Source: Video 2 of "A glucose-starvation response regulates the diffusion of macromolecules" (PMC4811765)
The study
The authors withdraw glucose from budding yeast, fission yeast and bacteria and examine the physical properties of the cells, using particle tracking, cell volume and mass measurements, stiffness measurements and cell shape after cell wall removal.

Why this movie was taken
It is the glucose-starved condition of a cell-shape test; a companion movie shows non-starved cells. Budding yeast (Saccharomyces cerevisiae, S288c background, MATa, bar1 deletion) were treated with the mating pheromone α-factor for 4-5 h to form shmoos, cells elongated by a mating projection, because untreated cells are already round. They were then washed into medium without glucose for 1 h at room temperature. The wall is digested with zymolyase (200 µg/mL, with 1 M sorbitol, at 30°C for 1 h in the protocol). Single panel, transmitted light in greyscale, with no fluorescent marker described. The frames carry no clock or scale bar; the frame interval, and when filming began relative to enzyme addition, are not stated.

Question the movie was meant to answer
What happens to the shape of glucose-starved shmoos when their cell wall is removed?

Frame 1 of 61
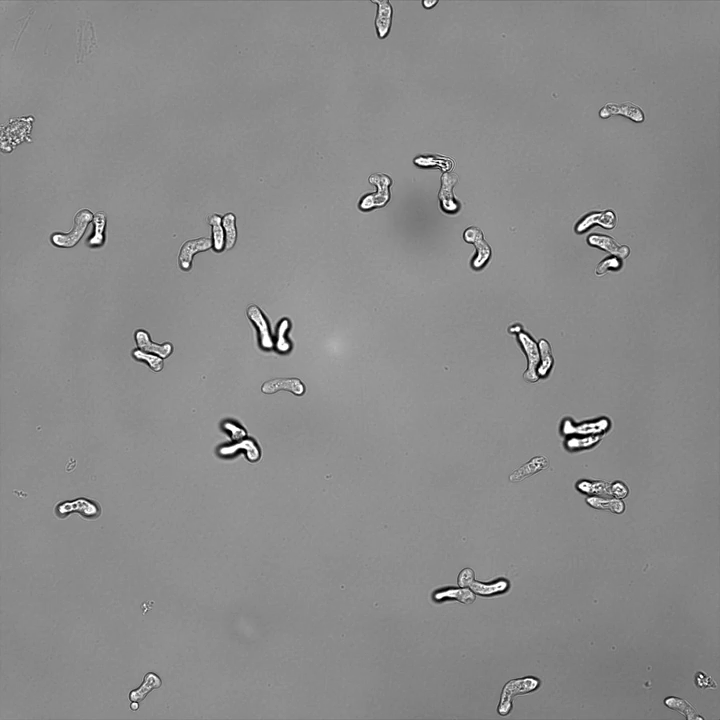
These are mating-type a yeast that have answered α-factor by arresting in G1 and directing growth to one site. Cdc42 and actin cables deliver secretory vesicles and wall synthases there, drawing a round cell out into a shmoo. Nearly every cell here is still elongated, many bent or with two broad lobes joined by a narrower waist, as expected after hours of pheromone and perhaps a second projection.

Normally the glucan-rich wall holds this shape against turgor. Zymolyase cuts its β-1,3-glucan, while sorbitol outside limits swelling and bursting. A spheroplast with a fluid interior should round up, because membrane and cortical tension are no longer opposed; a cell that stays elongated would need internal mechanical resistance, or wall that is not fully digested. An hour without glucose should also have lowered ATP and possibly cytoplasmic pH, so the test asks whether the starved interior can hold a shape.

Digestion may already have begun, but wall loss cannot be read directly. Some cells are strongly refractile, and one contains several round bodies, probably vacuoles or lipid droplets. Others are pale and granular, perhaps from leaked contents, although focal height also alters contrast. The granular clumps are probably remains of lysed cells. Small spheres at a few cell ends could be buds or escaping protoplast.

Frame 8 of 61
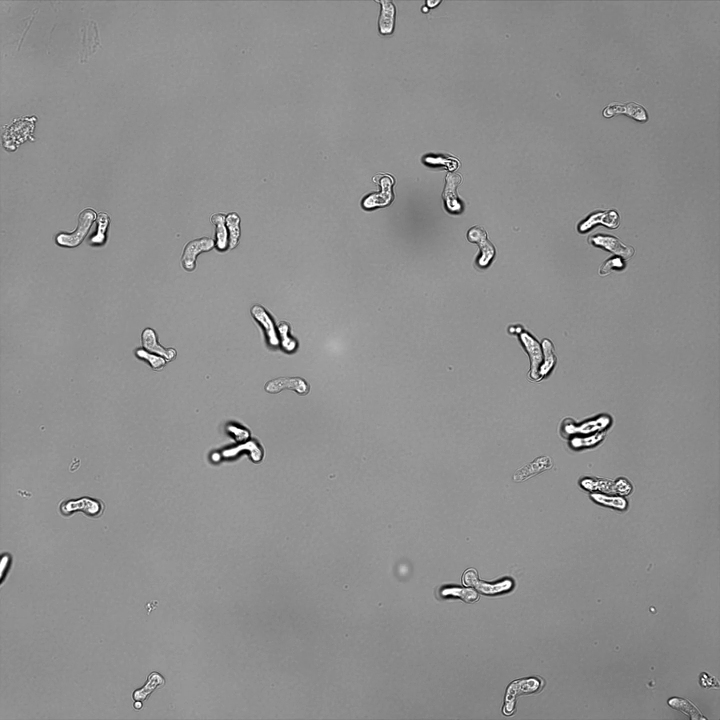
Zymolyase now appears to be opening the walls locally, but the starved cell bodies are not rounding up. One shmoo in the central cluster puts out a smooth sphere beyond its tip within the first recorded step, then holds it at nearly the same size. Its body loses a little projected area in that step, as expected if some protoplast has moved into the sphere. A cell at the upper edge gains a bead just as abruptly, while the shmoo with a terminal body, already two-lobed at the start, now shows two clear beads there. Such abrupt appearance in starved, recently G1-arrested cells favours escaping protoplast over buds, probably pushed by residual turgor through a weakened spot, although a portion parting inside thin wall would look alike.

In several other cells the dense body narrows or withdraws from one lobe, leaving a thin, pale outline, probably loosened wall, although focus could exaggerate the gap. The withdrawn bodies stay bent or rod-like. The small round portions show that membrane tension can act on them, while the larger interiors may resist it. Remaining wall could still be moulding those bodies, so a solid-like cytoplasm is not yet shown.

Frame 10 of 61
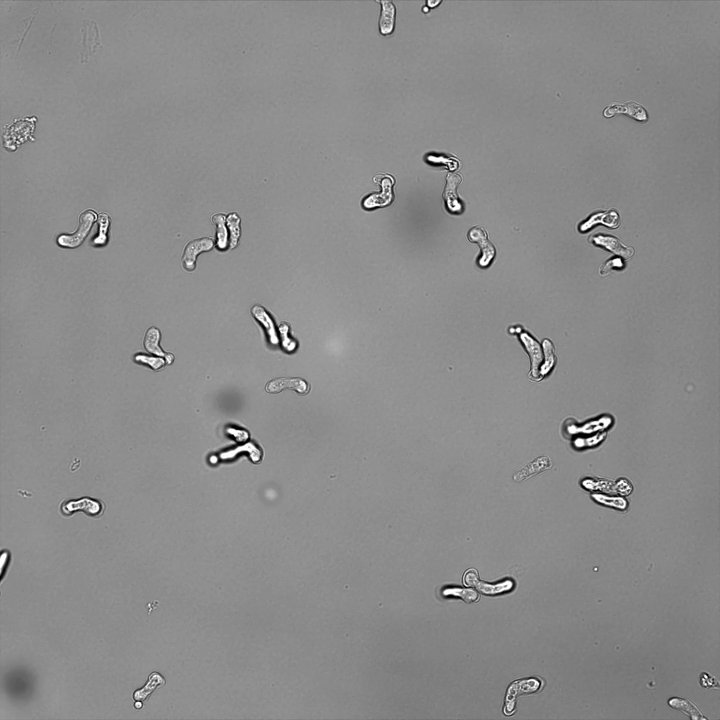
The starved protoplasts keep drawing away from their ends while their long bodies hold shape. Even over this short interval the clear gap beneath the envelope widens at one end of several cells, including the lower-centre pair, the bent shmoo of the upper-left pair and the lower end of the bead-bearing shmoo. No cell body clearly rounds up. The sphere at the tip of the central-cluster shmoo and the paired beads stay nearly the same size, so each extrusion seems to have stalled after its abrupt start. Residual turgor may have been relieved, or the interior may be too stiff to flow through the opening. These frames cannot separate the two.

The clearest movement is in one touching pair, where the paler shmoo swings against its neighbour while its broad lobe and small terminal knob persist. This looks more like a turn or roll than relaxation toward a sphere, probably as the contact between the two cells loosens. Keeping both lobes while turning fits an internally supported cell, but wall that is not yet digested would hold the shape just as well.

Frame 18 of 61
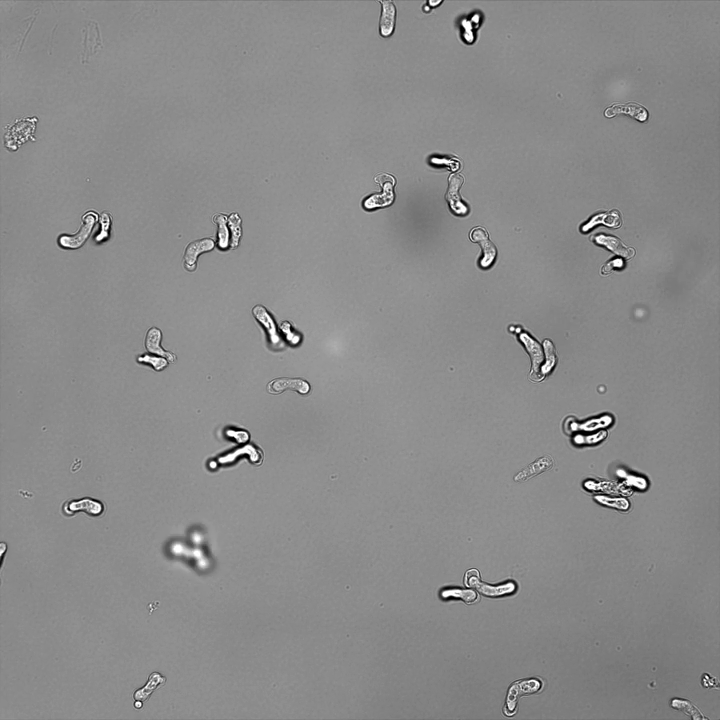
The starved shmoos still do not round up, and several interiors now sit farther from their outer envelopes. In the lower-centre pair, the dense body has drawn back from the upper lobe, leaving a pale, empty-looking cap. The bent shmoo of the upper-left pair and one lobed cell near the centre show similar pale ends. Water loss into 1 M sorbitol, added to any starvation-driven shrinkage, could pull protoplast from loosened wall, although tilt may exaggerate some gaps.

This matters because the freed ends are blunt, yet the bodies behind them stay bent or rod-like. That favours internal resistance, but wall along the flanks could still hold them. Withdrawal also weakens my earlier appeal to outward turgor, at least in these cells. The tip sphere and paired beads remain unchanged, so those extrusions are still stalled.

The lobed cells newly present near the top edge and beside the right-hand pair drifted in from suspension, so they are not new projections or divisions.

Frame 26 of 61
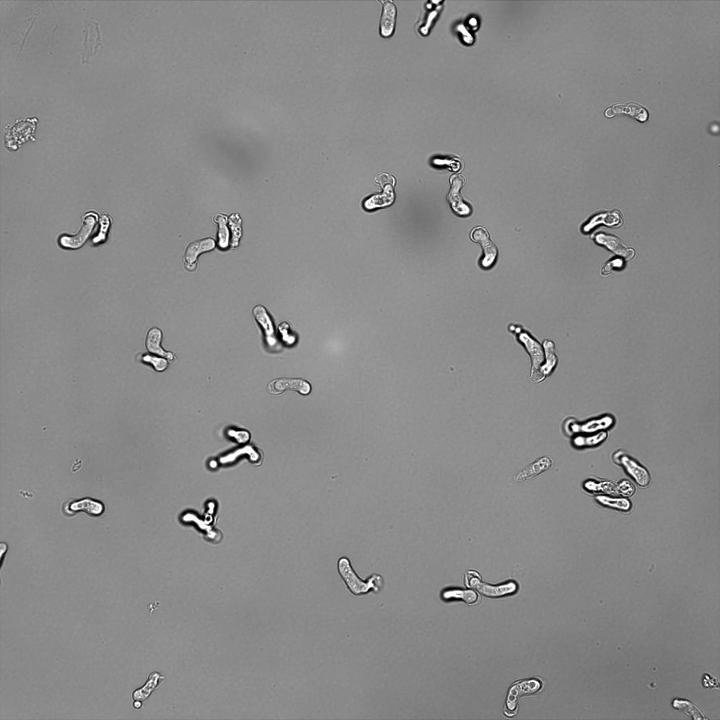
The starved shmoos keep their bent and rod-like shapes while protoplast keeps retracting in a few of them. In the left-hand touching pair, the refractile lower cell gradually loses its dense narrow tip, leaving a faint outline beyond a shorter body, although some tilting could contribute. The bent cell below centre shows a clearer gap at its hollow-looking end. In the lower-centre pair, the emptied cap looks more creased, as expected if softened wall is no longer supported from inside.

These outlines show that some envelope survives, so digestion is probably incomplete and flank wall could still brace the bodies. The retracted portions nonetheless do not gather into spheres, which fits a stiff interior without proving it. The tip sphere and paired beads remain stalled.

The largest apparent changes are passive: one cell in the right-hand cluster tips flat, exposing its elongated body and pale cap, and suspended cells settle, including a lobed group and a bent shmoo with an irregular end.

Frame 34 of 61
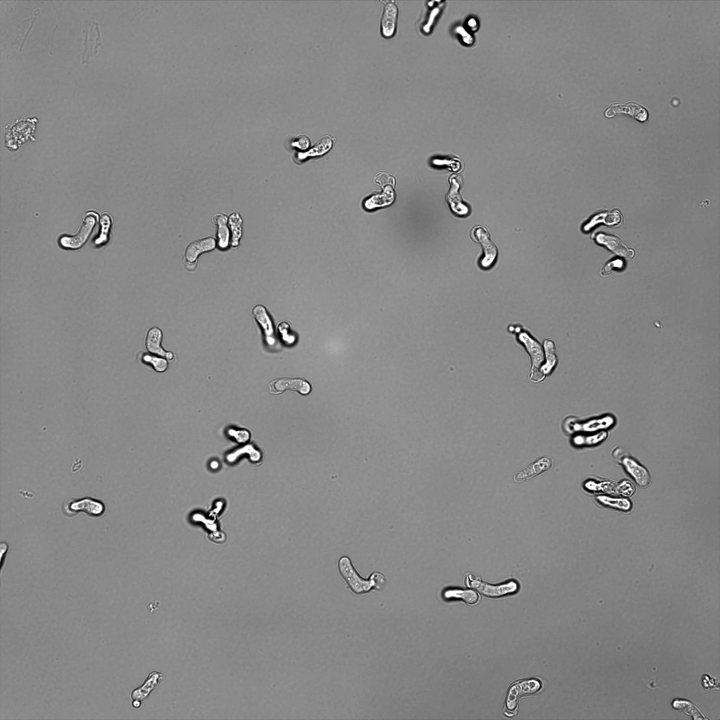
The parent of the tip sphere in the central cluster now draws away from it, the clearest sign so far that a main body can shorten without becoming a ball. The sphere stays round, the same size and almost in place. The parent's tip begins to recede early in the interval and continues step by step, cutting the dense body's long axis by about a sixth. This looks like protoplast retracting along its own arm, not a neck snapping, probably through water loss or partial relaxation. The shortened parent remains bent and does not visibly widen, so its contents are not simply gathering toward a sphere.

Elsewhere, softened ends fail abruptly. In the lower-centre pair, the emptied cap shrivels to a crumpled remnant in about two recorded steps, consistent with continuing wall digestion. In two bent cells above and right of centre, the rounded end lobe of the protoplast collapses to a narrow, crooked tip within a step or two, while a round envelope still surrounds it. A collapse inside persisting wall suggests protoplast losing volume or leaking, and a crooked tip is the opposite of what a fluid interior under membrane tension should form. Residual flank wall remains an alternative for the long bodies.

The lobed pair newly present near the upper centre settled from suspension.

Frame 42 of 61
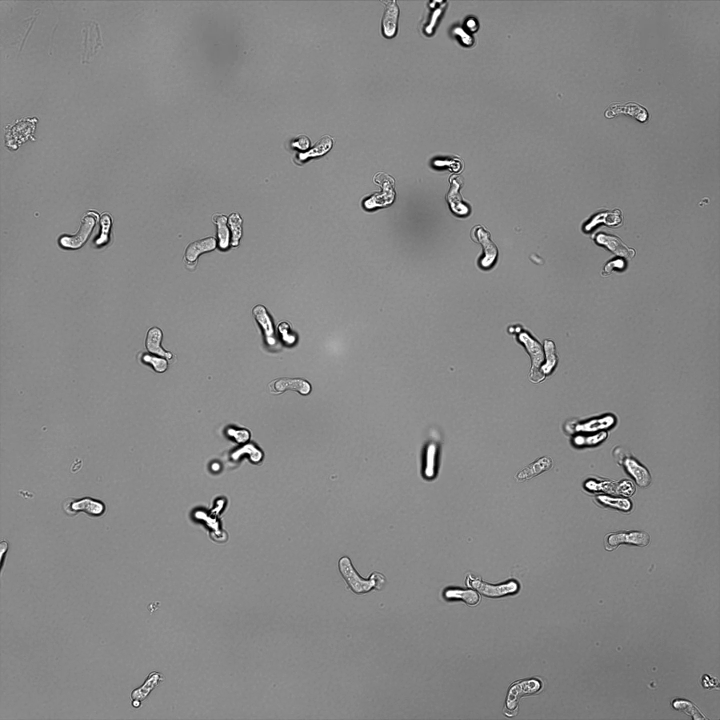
The starved shmoos still do not round up, even as their protoplasts and emptied ends keep receding. The parent of the tip sphere draws back further along its arm, losing about another seventh of its length, and faint outlines start to show in the vacated space. They are probably the emptied wall of the arm, so sphere and parent seem to have parted inside one sleeve. The sphere keeps its size and the shorter parent is still bent, so a small protoplast fragment and a main body hold different shapes in the same medium.

The pale caps on the upper cell of the stacked pair and on a neighbouring cell look fainter, probably from continuing wall digestion, while the dense bodies behind them stay long.

Two newcomers add a useful control. One drifts in strongly refractile, then lies flat and pale within a couple of recorded steps, and another is just arriving. Both are already elongated with a pale cap, so adhesion to the glass is not what holds these shapes. Residual wall and a stiff interior remain the candidates.

The lobed cell above centre now has a coarser, more granular interior without changing its overall outline much. This could be organelle clumping or early leakage, although a small tilt could contribute.

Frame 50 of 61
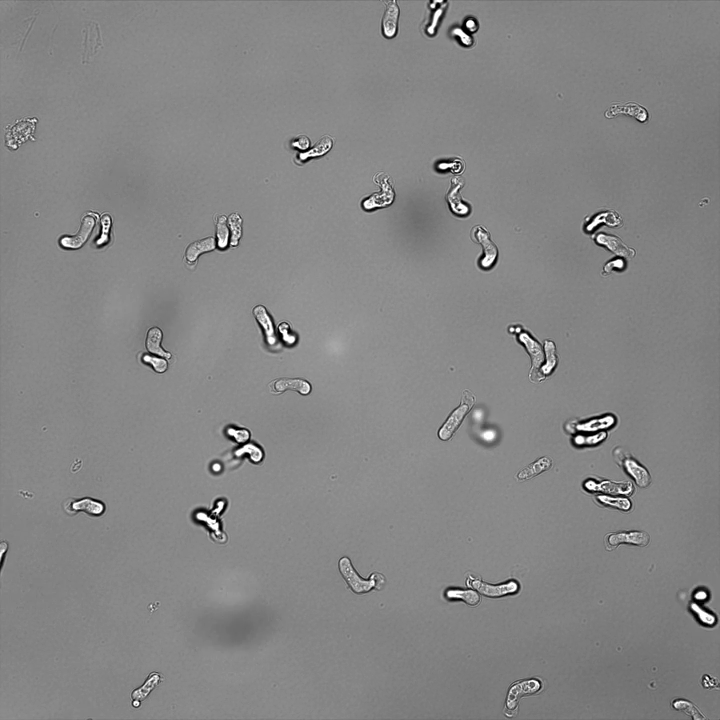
The starved shmoos remain elongated, and the newest arrival strengthens the case that this shape belongs to the cell and not to its attachment. The shmoo that was just arriving drops flat within one recorded step, then stays a straight rod with an empty, ragged cap for the rest of the interval. Its dense body ends bluntly behind that cap, so the protoplast has withdrawn from loosened wall without shortening into a ball.

The parent of the tip sphere keeps retracting, but more slowly than before, and two faint parallel outlines now run from it toward the unmoving sphere. This is probably the emptied wall of its arm, so sphere and parent would be two portions of protoplast left at either end of one sleeve.

In the lower-right cluster, one cell's round, granular end lobe collapses to a narrow, irregular end within about two recorded steps and does not recover. Deflation or leakage is likely, although a cell passing overhead at that moment may have nudged it. The round lobe of the uppermost cell in the upper-right cluster turns ragged at about the same time. The rest of both bodies is still long, so failure at one end does not release the whole cell to round. Stiff interior and residual flank wall both stand.

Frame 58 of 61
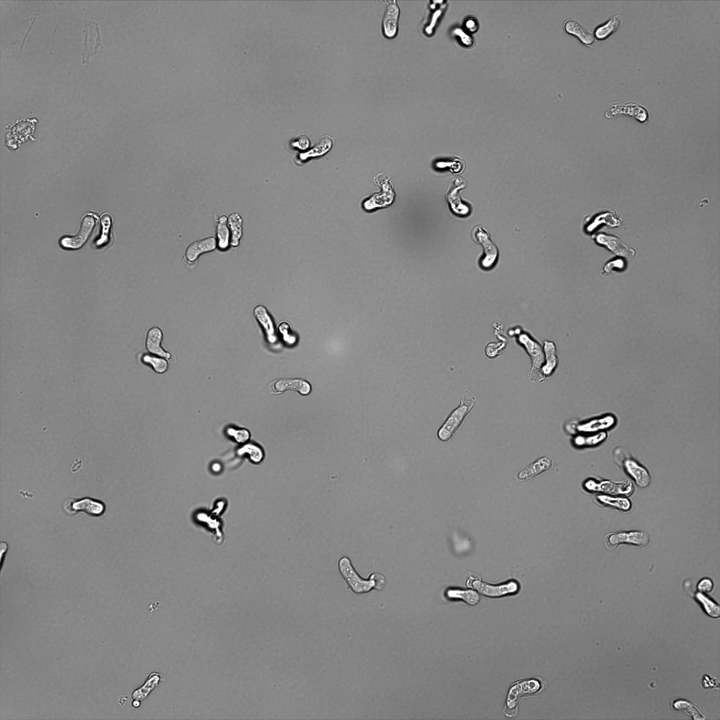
The starved shmoos still keep their long, bent bodies late in the recording, while a thin end fails locally. In the refractile cluster left of centre, the lower cell's pale, rounded end lobe narrows to a small pointed remnant, mostly in the second half of the interval, with little change in the rest of the cluster. An emptied wall cap probably buckled or was digested away, although leakage from a thin protoplast pocket would look similar.

A newcomer beside the bead-bearing shmoo is a useful exception: a small round body trailing a crumpled envelope. It arrived this way, so its rounding was not seen. It may be a protoplast remnant or a lysed cell, and so shows that elongation is not universal here.

Two elongated cells settling near the upper right edge lie flat within about a recorded step and stay long. Persistent form despite failing ends favours a stiff starved interior, but surviving flank wall is not excluded without the non-starved comparison.

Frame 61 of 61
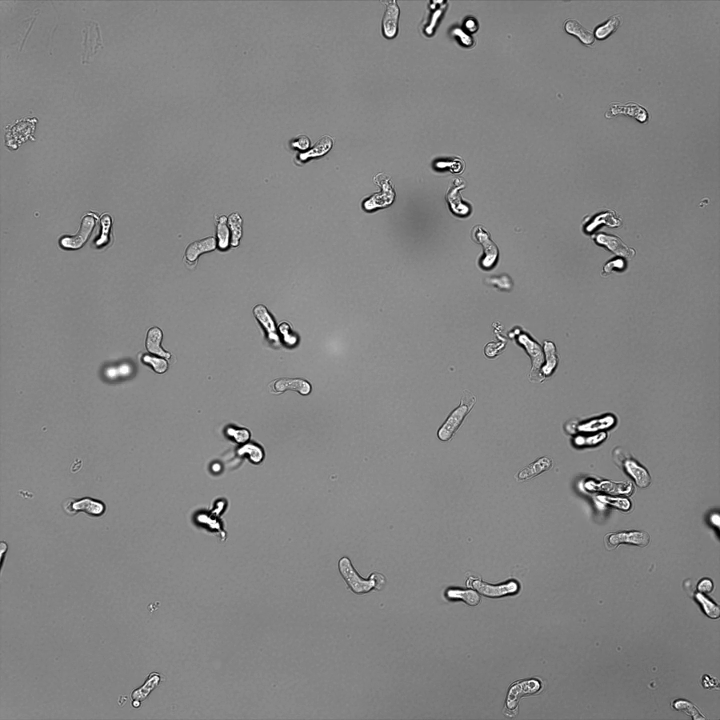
The starved shmoos finish the recording without rounding up, although thin ends are still failing. In the refractile pair left of centre, the pale cap at the lower end of the longer shmoo shrinks to a ragged remnant in about one recorded step, and the end remnant in the three-armed cluster contracts to a small stub. Wall buckling is likely, although a slight nudge could contribute, since the paired beads also swing a little about their shmoo. The long bodies behind these ends keep their outlines. The parent of the tip sphere has almost stopped retracting, and two faint, parallel outlines still run from it to the sphere, which probably lies at the end of an emptied wall sleeve. The bodies arriving beside the left-hand pair, on the right-hand cluster and at the right edge are drifting in from suspension, too defocused to judge their shape.

Across the movie, the protoplasts withdraw from loosened ends, and some shorten, yet they do not relax into balls. That is most simply explained by a starved cytoplasm too stiff for membrane tension to reshape. Volume loss and crowding may contribute, but in energy-depleted fission yeast acidification and protein assembly are proposed, because osmotically compressed cells could still round (PMC4850707). Visible wall remnants mean flank wall may still help hold some cells here.

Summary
Pheromone-treated yeast build an elongated shape by polarized secretion, and their glucan wall normally maintains it. Zymolyase removes that support, leaving membrane tension to round any protoplast whose interior can flow. Times are frame numbers because the interval is unknown.

At frame 1 nearly all the starved shmoos are long, bent or lobed. The wall appears to open locally: a small sphere emerges beyond one tip by frame 2 and a bead at another cell by frame 5, then both stall. From about frame 6 to 26, dense protoplasts withdraw from one end of several cells, leaving pale caps that later crease, crumple or fade. From about frame 28 the parent of the tip sphere retracts along its arm, losing some 40% of its length by frame 61, while the sphere stays put and an emptied sleeve becomes visible between them. Rounded end lobes of several cells collapse abruptly between frames 26 and 58. Through frame 61 most main bodies remain rod-like or bent, while further elongated cells settle from suspension. Starvation probably makes the cytoplasm solid-like; volume loss, acidification and protein assembly are candidate causes that this movie cannot separate.

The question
Most starved shmoos stay elongated as their walls loosen: the main bodies do not relax into spheres. Comparing frames 1, 10, 34 and 61 shows this best, and the cap-bearing rod that settles at frame 43 shows that the shape does not depend on adhesion to the glass. Some lobes and bodies do shorten, and one small round body arrives late with a crumpled envelope.

The non-starved companion makes the contrast. There, over the same number of frames, protoplasts squeeze out through an opening as spheres that keep growing while the long shell empties, and more than a dozen round bodies are present at the end. When glucose is returned to starved shmoos, in another companion, several also release large spheres from emptied shells. Starved cells therefore can round, which supports a reversible change in the interior. Caps and sleeves still show incomplete wall removal here, so flank wall could brace some bodies, and equal digestion in the three movies is not shown. In related work, energy-depleted fission yeast kept their rods after the wall stain was lost, and rounded when medium was returned even in 1 M sorbitol, so crowding alone seemed insufficient (PMC4850707). Whether glucose starvation raises crowding in budding yeast is disputed, since one tracer moves faster (PMC9996311).

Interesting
1. Protoplast often withdraws from just one end (lower-centre pair, frames 8-34). Wall may be weaker, or membrane less anchored, at the newer projection. Withdrawal is fairly certain; which end is a guess. Pulse-label old wall before α-factor and add a membrane marker.

2. Small beads are round and constant in size while their parent bodies stay bent (frames 10-61), even when one parent shortens strongly with little widening. Small fragments may lack the stiff interior, or their high curvature may let tension dominate; the parent may be losing volume. The contrast is clear, the cause uncertain. Track tracer particles and label organelles in beads and bodies, measure volume in three dimensions, and use a wall stain to exclude moulding.

3. Internal state varies: the bent cell near the lower edge keeps several large round bodies, more distinct from frame 10, while the cell nearest the upper-right corner at the start turns coarser and granular by frame 50. Vacuole remodelling and early death are possible; confidence is low because focus changes contrast. Image a vacuole dye with a viability dye, and compare shape retention in live and dead cells.

